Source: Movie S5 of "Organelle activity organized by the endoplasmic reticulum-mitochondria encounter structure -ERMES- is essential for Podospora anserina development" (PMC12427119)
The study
The authors examine how ERMES, a complex that tethers the endoplasmic reticulum (ER) to mitochondria, contributes to organelle organization, growth and development, using among others the thermosensitive MDM10 mutant mdm10-1.

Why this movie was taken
It follows a living leading hypha, probably mdm10-1 grown at 27°C (permissive temperature), expressing endogenously tagged RTN1-GFP (green), a reticulon that shapes ER membranes. Earlier work in wild type placed RTN1 in the peripheral ER, in apical ER domains and at the Spitzenkörper, an apical body that organizes vesicle secretion at the tip. Confocal imaging; top panel: GFP alone; bottom panel: GFP over bright field. The tip is to the right. The printed clock runs from 0000 to 04:59, apparently min:s. Scale bar unlabelled, probably 5 µm as in the related figure.

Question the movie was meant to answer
Where is RTN1-labelled membrane in this hypha, and how does it behave over time as the hypha grows?

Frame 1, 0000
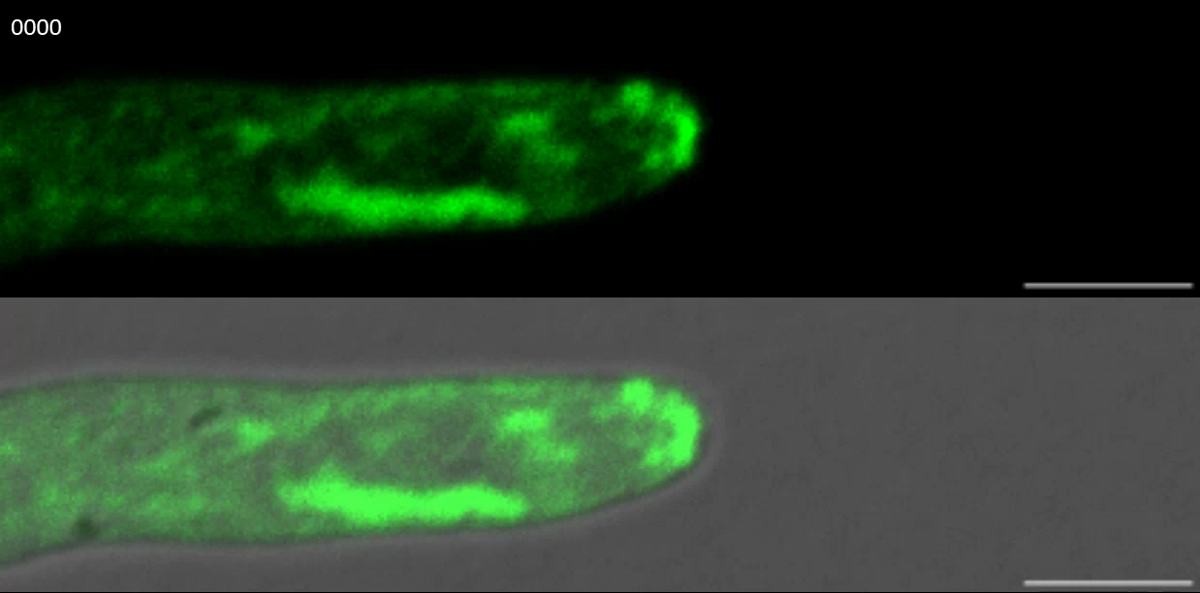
A leading hypha extends only at its apex, where secretory vesicles gather at the Spitzenkörper and fuse with the membrane to deliver wall enzymes and new surface. The ER behind it supplies proteins and lipids, and reticulons such as RTN1 wedge into its membrane to stabilise highly curved tubules and sheet edges. RTN1-GFP therefore reports where this shaped ER is concentrated, not all ER. ERMES, of which MDM10 is a part, tethers ER to mitochondria; if this is mdm10-1 at permissive temperature, the movie asks how that ER is arranged and whether it keeps pace with the tip.

At the start the hypha is strongly polarised. RTN1 forms an intense cap lining the apical dome, with a dimmer core behind it and a clump on one shoulder, so it looks more like ER gathered around the apical secretory zone than one compact Spitzenkörper spot, though confocal resolution cannot separate the two. About 5 µm back, if the bar is 5 µm, a thick strand some 7 µm long hugs one flank, probably bundled or stacked ER. Smaller patches and a faint mesh fill the rest, around darker spaces probably occupied by other organelles. Growth cannot be judged from one frame.

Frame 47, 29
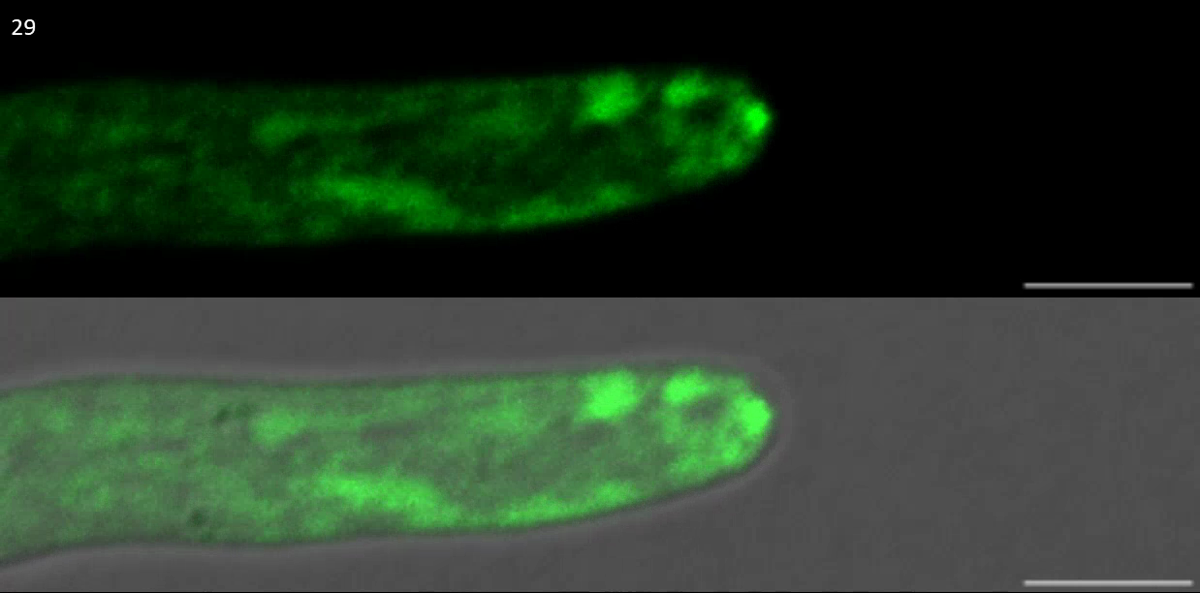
The hypha is growing, and its RTN1-labelled ER is being remodelled as the tip advances. The apex extends by about 2.1 µm in 29 s (roughly 4.3 µm/min if the bar is 5 µm), with strong RTN1 signal at its front throughout, so this pool is carried forward or continually replenished. The cap contracts from a crescent into a more compact spot, closer to the Spitzenkörper-like pattern I doubted earlier, with a loop of ER behind it around a dark space.

The shoulder clump does not keep pace. It first stretches forward as a strand about 3 µm long at 00:15-00:20, then breaks up by 00:26, leaving a clump that lies nearly 5 µm behind the apex, slightly rearward of its start, and a smaller clump ahead of it. Splitting of one ER body would explain the pair. The flank strand thins, spreads forward to about 10 µm and partly separates in two; its dimming probably reflects spreading of its membrane, though some may have left focus. A dark granule farther back moves forward about 3.3 µm, faster than the tip, while another near it moves only about 0.5 µm, so flow of the whole cytoplasm cannot explain both and motor transport is likely for the faster one.

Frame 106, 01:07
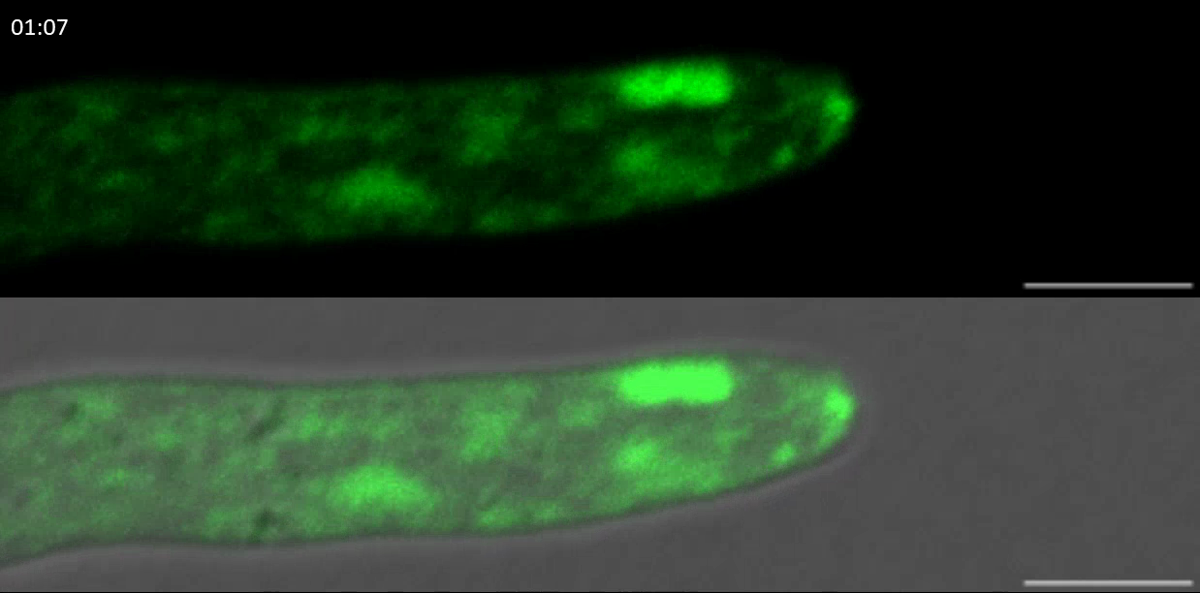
The ER behind the apex is consolidating while the tip keeps growing: the hypha gains about 2.5 µm in 38 s, again near 4 µm/min, so this reorganisation does not visibly slow extension. The two RTN1-rich clumps on the shoulder first elongate, then become bridged by about 48 s, and finally shorten into one intense bar about 3.5 µm long. Membrane flow along connecting tubules, ER fusion or simple bundling could all join them; apical ER bodies in this fungus are known to fuse and divide [PMC8546617]. The bar shortens from both ends: its rear creeps forward by nearly 1 µm while its front draws back by about 1 µm, ending nearly 4 µm behind the apex. That points to contraction or packing of one connected body rather than a piece merely lagging the tip, although focus may add to its brightness.

The ER loop behind the apex opens into strands and patches and largely disperses, some of it perhaps supplying the bar. The apical RTN1 pool persists but shrinks, then spreads along the dome again, so its compaction was transient. Farther back, the flank strand's rear part gathers into a patch almost in place while its front part fades.

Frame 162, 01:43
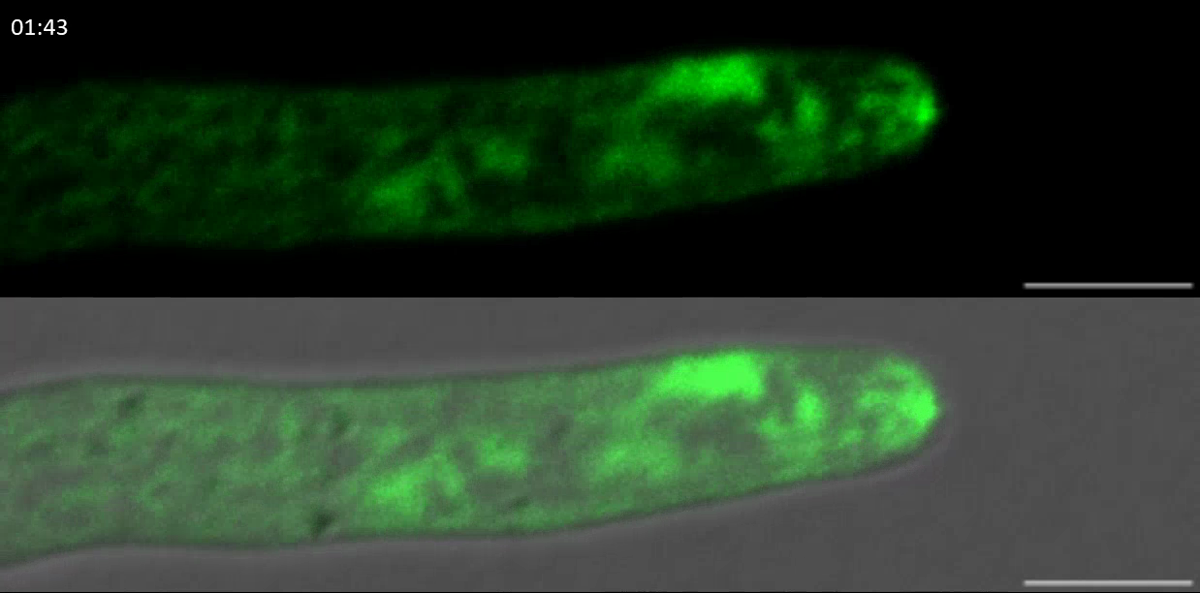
The hypha keeps extending at about 4 µm/min (roughly 2.4 µm in 36 s) while the consolidated ER proves to be a temporary arrangement. The shoulder bar first contracts into a thicker block about 2.2 µm long by 01:19-01:25, then stretches to about 3 µm with a tapering, dimmer rear. Such reversible packing suits a pliable bundle or stack of RTN1 membrane better than a rigid body. Its front falls from nearly 4 to about 5 µm behind the apex, so it is only loosely coupled to tip advance.

As the block forms, a wavy RTN1 strand appears between it and the apex, then branches into a mesh reaching toward the tip and breaks into patches. This may be ER tubules supplying the apical zone, but direction of membrane flow cannot be read from the signal. The apical pool spreads into a crescent, then refocuses into a spot with short strands behind, so it repeatedly changes shape without interrupting growth. Farther back, the flank patch loosens into oblique strands.

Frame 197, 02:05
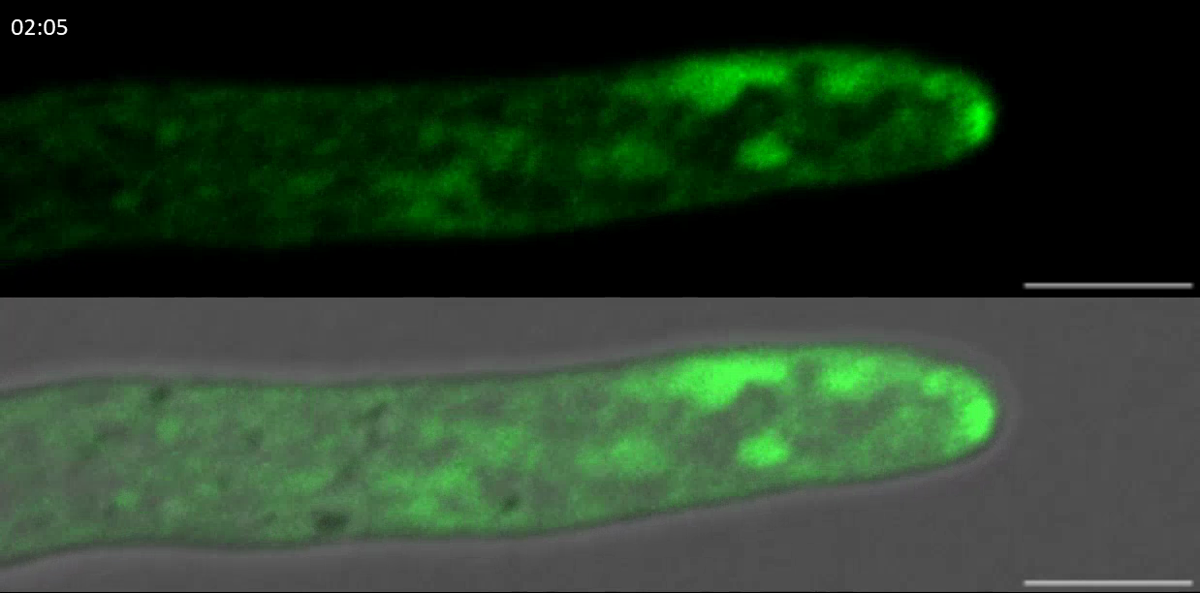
The advancing tip seems to leave ER behind as new subapical clusters: the hypha gains about 1.7 µm in 22 s (4-5 µm/min), and the mesh behind the apex resolves into separate RTN1-rich bodies. By 01:51 part of it appears as spots along the shoulder, which merge by 01:54 into a second bar ahead of the old one and then loosen into a patch. This repeats the two-clump arrangement seen around 00:29, so such clusters probably form near the tip and fall behind. The old bar's front is now about 6 µm from the apex.

Deeper in the cytoplasm, a branched strand curves toward the shoulder, then retracts or breaks into a compact clump about 1.4 µm across. The clump drifts slightly rearward, so bulk forward flow alone cannot explain its motion. Tubule retraction or motor pulling could, though connections may lie out of focus. The apical RTN1 pool fragments, then regathers as a cap on the dome, while the rear flank strands fade into mesh.

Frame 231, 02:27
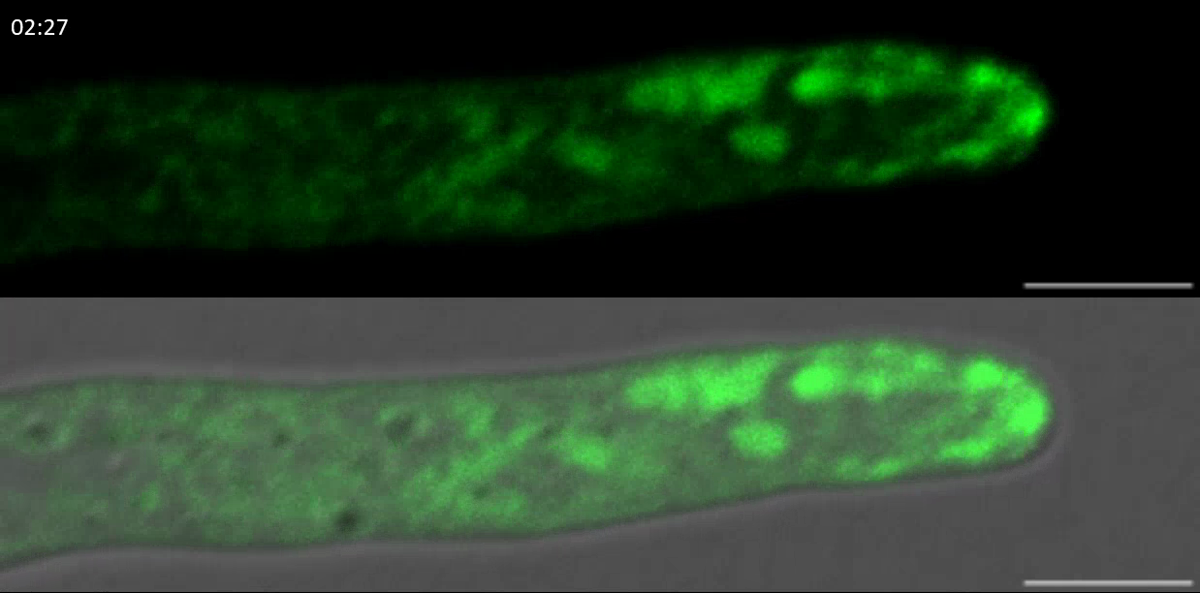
The dense ER clusters left behind by the tip stay put or slip slightly rearward, while new RTN1-labelled ER fills the ground gained. The apex advances about 1.6 µm in 22 s (still 4-5 µm/min), but the old shoulder bar shifts back by about 0.5 µm, so its front is now about 8 µm behind the apex. The second bar repeats its history: it tightens by 02:12-02:20, then by 02:27 becomes a bright knot at its rear, nearly 1 µm behind its earlier centre, with a looser mesh stretching forward. The fine RTN1 mesh much farther back does the opposite and travels forward at nearly 3 µm/min, so not all subapical ER is held. Attachment of the clusters to the cell cortex, microtubules or other organelles could resist this flow, and their small rearward shift could reflect motor pulling; the movie cannot say which.

Near the tip, RTN1 strands now also build up along the opposite flank. By 02:27 they run back from the persistent apical spot along both sides of a dim core, which other organelles or vesicles probably occupy. The deeper clump changes shape almost in place. Behind it, a diffuse patch condenses and shifts rearward about 1 µm, and oblique strands sharpen, perhaps tubules aligned along cytoskeletal tracks.

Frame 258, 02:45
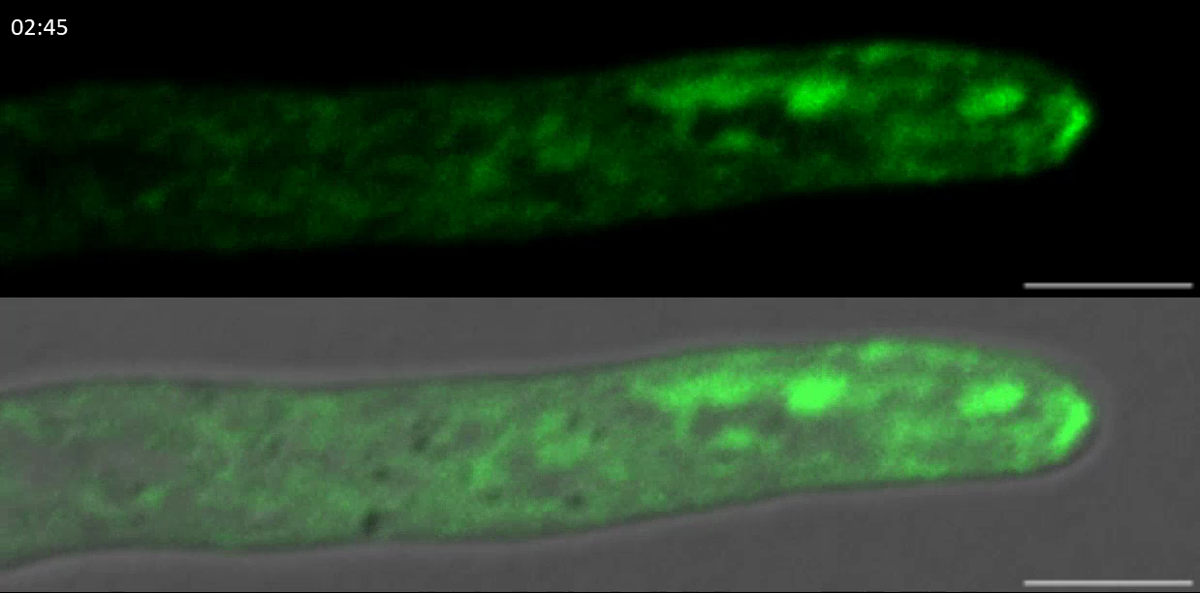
The apical zone sheds another RTN1-rich ER cluster, the clearest support so far for clusters forming near the tip and then falling behind. The hypha gains about 1.3 µm in 18 s (still 4-5 µm/min), while a shoulder clump next to the apical pool separates from it. The clump advances less than the tip, so the gap to the apex grows from about 1 to 2 µm, and it shifts inward from the cortex. Cortical attachment therefore does not hold it rigidly.

The second bar first extends a strand forward from its knot, then loses it by 02:39 as the knot thickens in place. Retraction into the knot is plausible, though the strand could have dispersed. The old bar thins and the deeper clump flattens and fades, so clusters seem to loosen as they age; focus may contribute.

The opposite-flank strands dissolve into mesh that partly fills the dim core by 02:45. The apical pool narrows to a spot, then spreads as a short band along one side of the apex.

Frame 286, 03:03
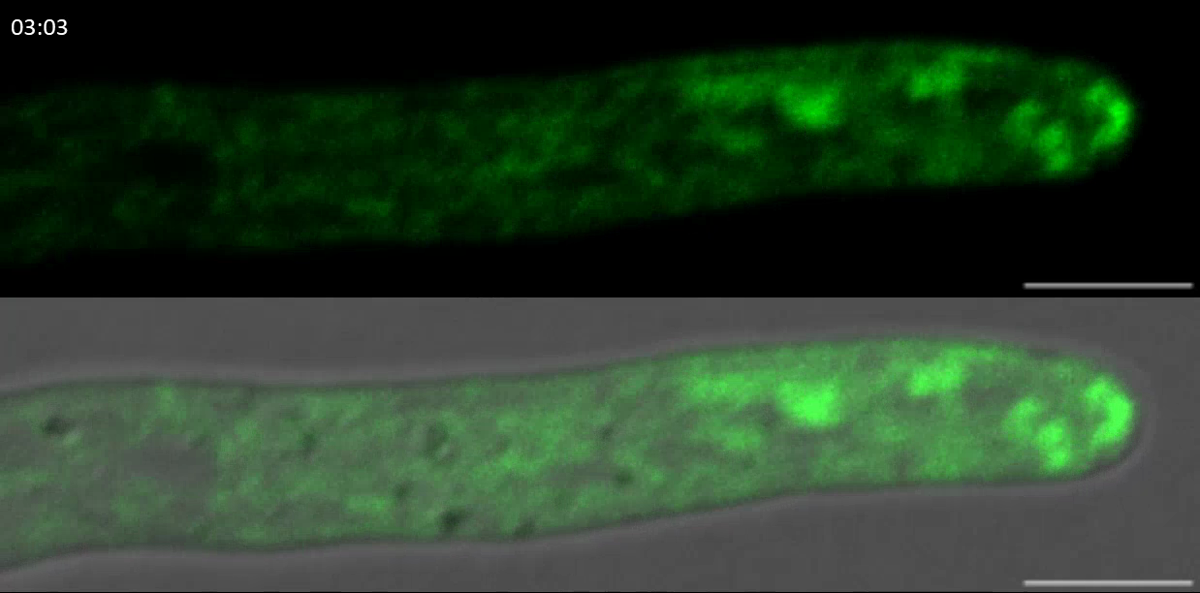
The apical zone is forming its next set of ER clusters within seconds of shedding the last. The hypha gains about 1.3 µm in 18 s (still 4 µm/min) while the apical RTN1 pool spreads along the dome and refocuses. Strands behind it surround a dim core by 02:59. By 03:03 they have condensed into clumps 2-3 µm behind the apex, with little signal between them and the apical crescent, consistent with partial detachment.

The clump shed earlier shrinks and shifts rearward, then blends with a cortical patch by about 02:57-02:59. ER fusion or overlap would fit, as would dispersal while the patch expands inward.

The second bar's knot holds its place, now about 9 µm behind the apex, as the old bar fades. Farther back, a dark granule moves forward about 2.3 µm and an RTN1-poor body, probably a nucleus or vacuole, rounds up and also advances. The dim RTN1 mesh around them creeps forward too, at nearly 2 µm/min. The contrast is therefore between a stationary dense cluster and a moving cytoplasm that includes ER, which suggests the cluster is held while the finer network yields to flow or transport.

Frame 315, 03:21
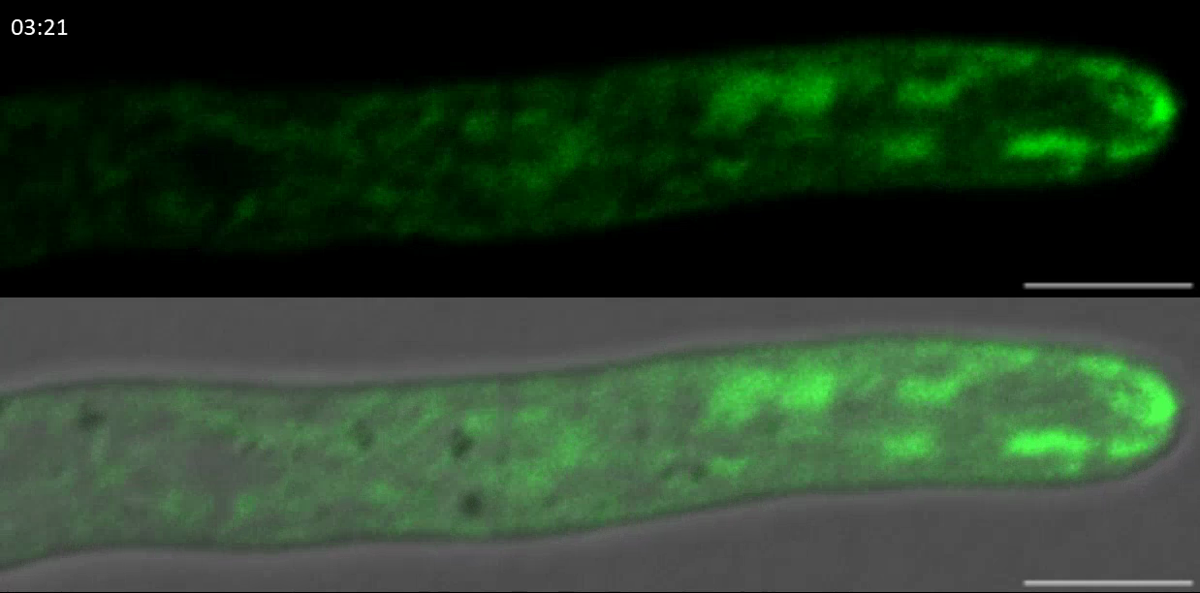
The apical zone builds its next RTN1-rich bar on the flank opposite the earlier shoulder clusters, so cluster formation is not tied to one side. The hypha gains about 1.4 µm in 18 s (4-5 µm/min). The clumps behind the apex first rejoin the apical crescent as a looped strand by 03:04-03:06, so the detachment I inferred at 03:03 was not lasting. They then spread into a strand by 03:12, condense into a bright body by 03:15-03:18, and stretch to about 2.4 µm. Tubule bundling or ER stacking would fit; new RTN1 synthesis is unlikely to be this fast.

A dim core now separates RTN1 strands on both flanks, with an apical spot and backswept arms ahead. Vesicles or mitochondria may fill it, but neither is labelled.

The second bar's knot loosens into a patch with ER behind it, now about 10 µm from the apex, as aging clusters did before. The round RTN1-poor body advances about 1.4 µm, keeping pace with the tip, and the RTN1 mesh around it moves forward at a similar 3-4 µm/min. Shared motion of body and mesh favours forward flow of the whole cytoplasm there, although motors could move both.

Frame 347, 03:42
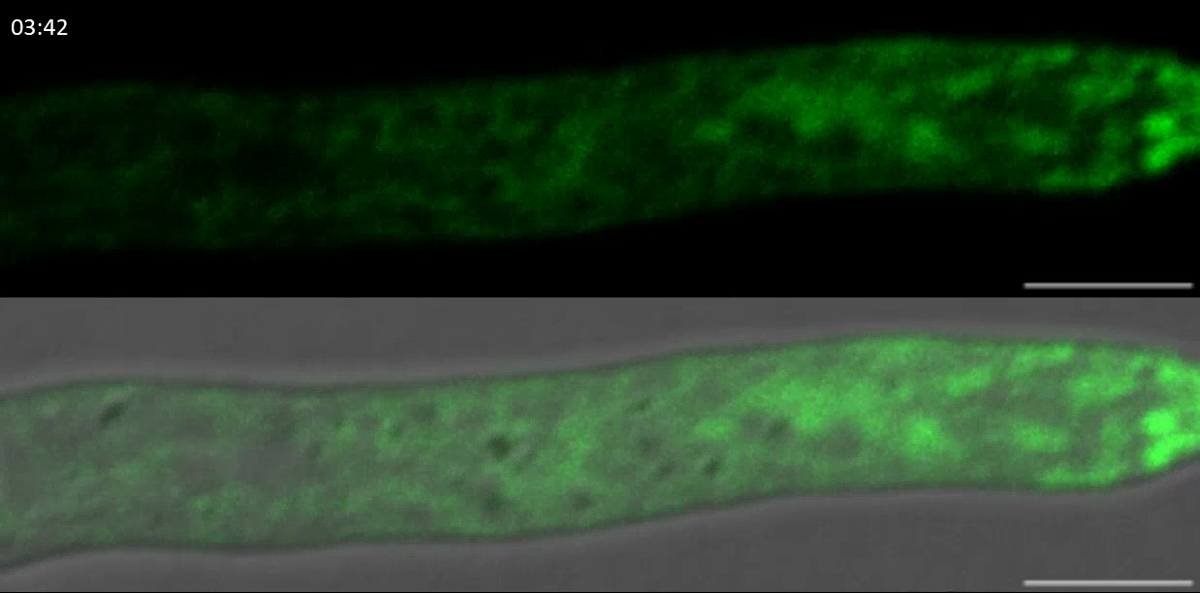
The RTN1-rich bar built on the opposite flank loosens quickly: this ER shortens from about 2.4 to 1.6 µm by 03:24, rounds into a clump just over 1 µm by 03:28-03:31, then fades into a dim patch, all nearly in place. Earlier bars stayed bright longer, so packed ER does not have a fixed lifetime. Its membrane may disperse into the surrounding mesh, but moving out of the focal plane would look the same.

The hypha grows at about 4 µm/min until its apex reaches the edge of the field at about 03:28, after which the foremost pool is progressively cut off. Just behind it, the cap's backswept arm thickens into a clump by 03:31, becomes part of a patchy band across the tip by 03:35, then lines the flank of the dome again at 03:38. Bright knots occupy this zone at 03:42, so RTN1-labelled ER keeps reorganising near the tip.

The second bar's remnant loosens into diffuse mesh and starts to drift forward. Farther back the round RTN1-poor body advances about 1.4 µm, dark granules 0.6-1.2 µm, and the RTN1 mesh 2-3 µm/min, so an ER cluster may rejoin the moving network once it loosens.

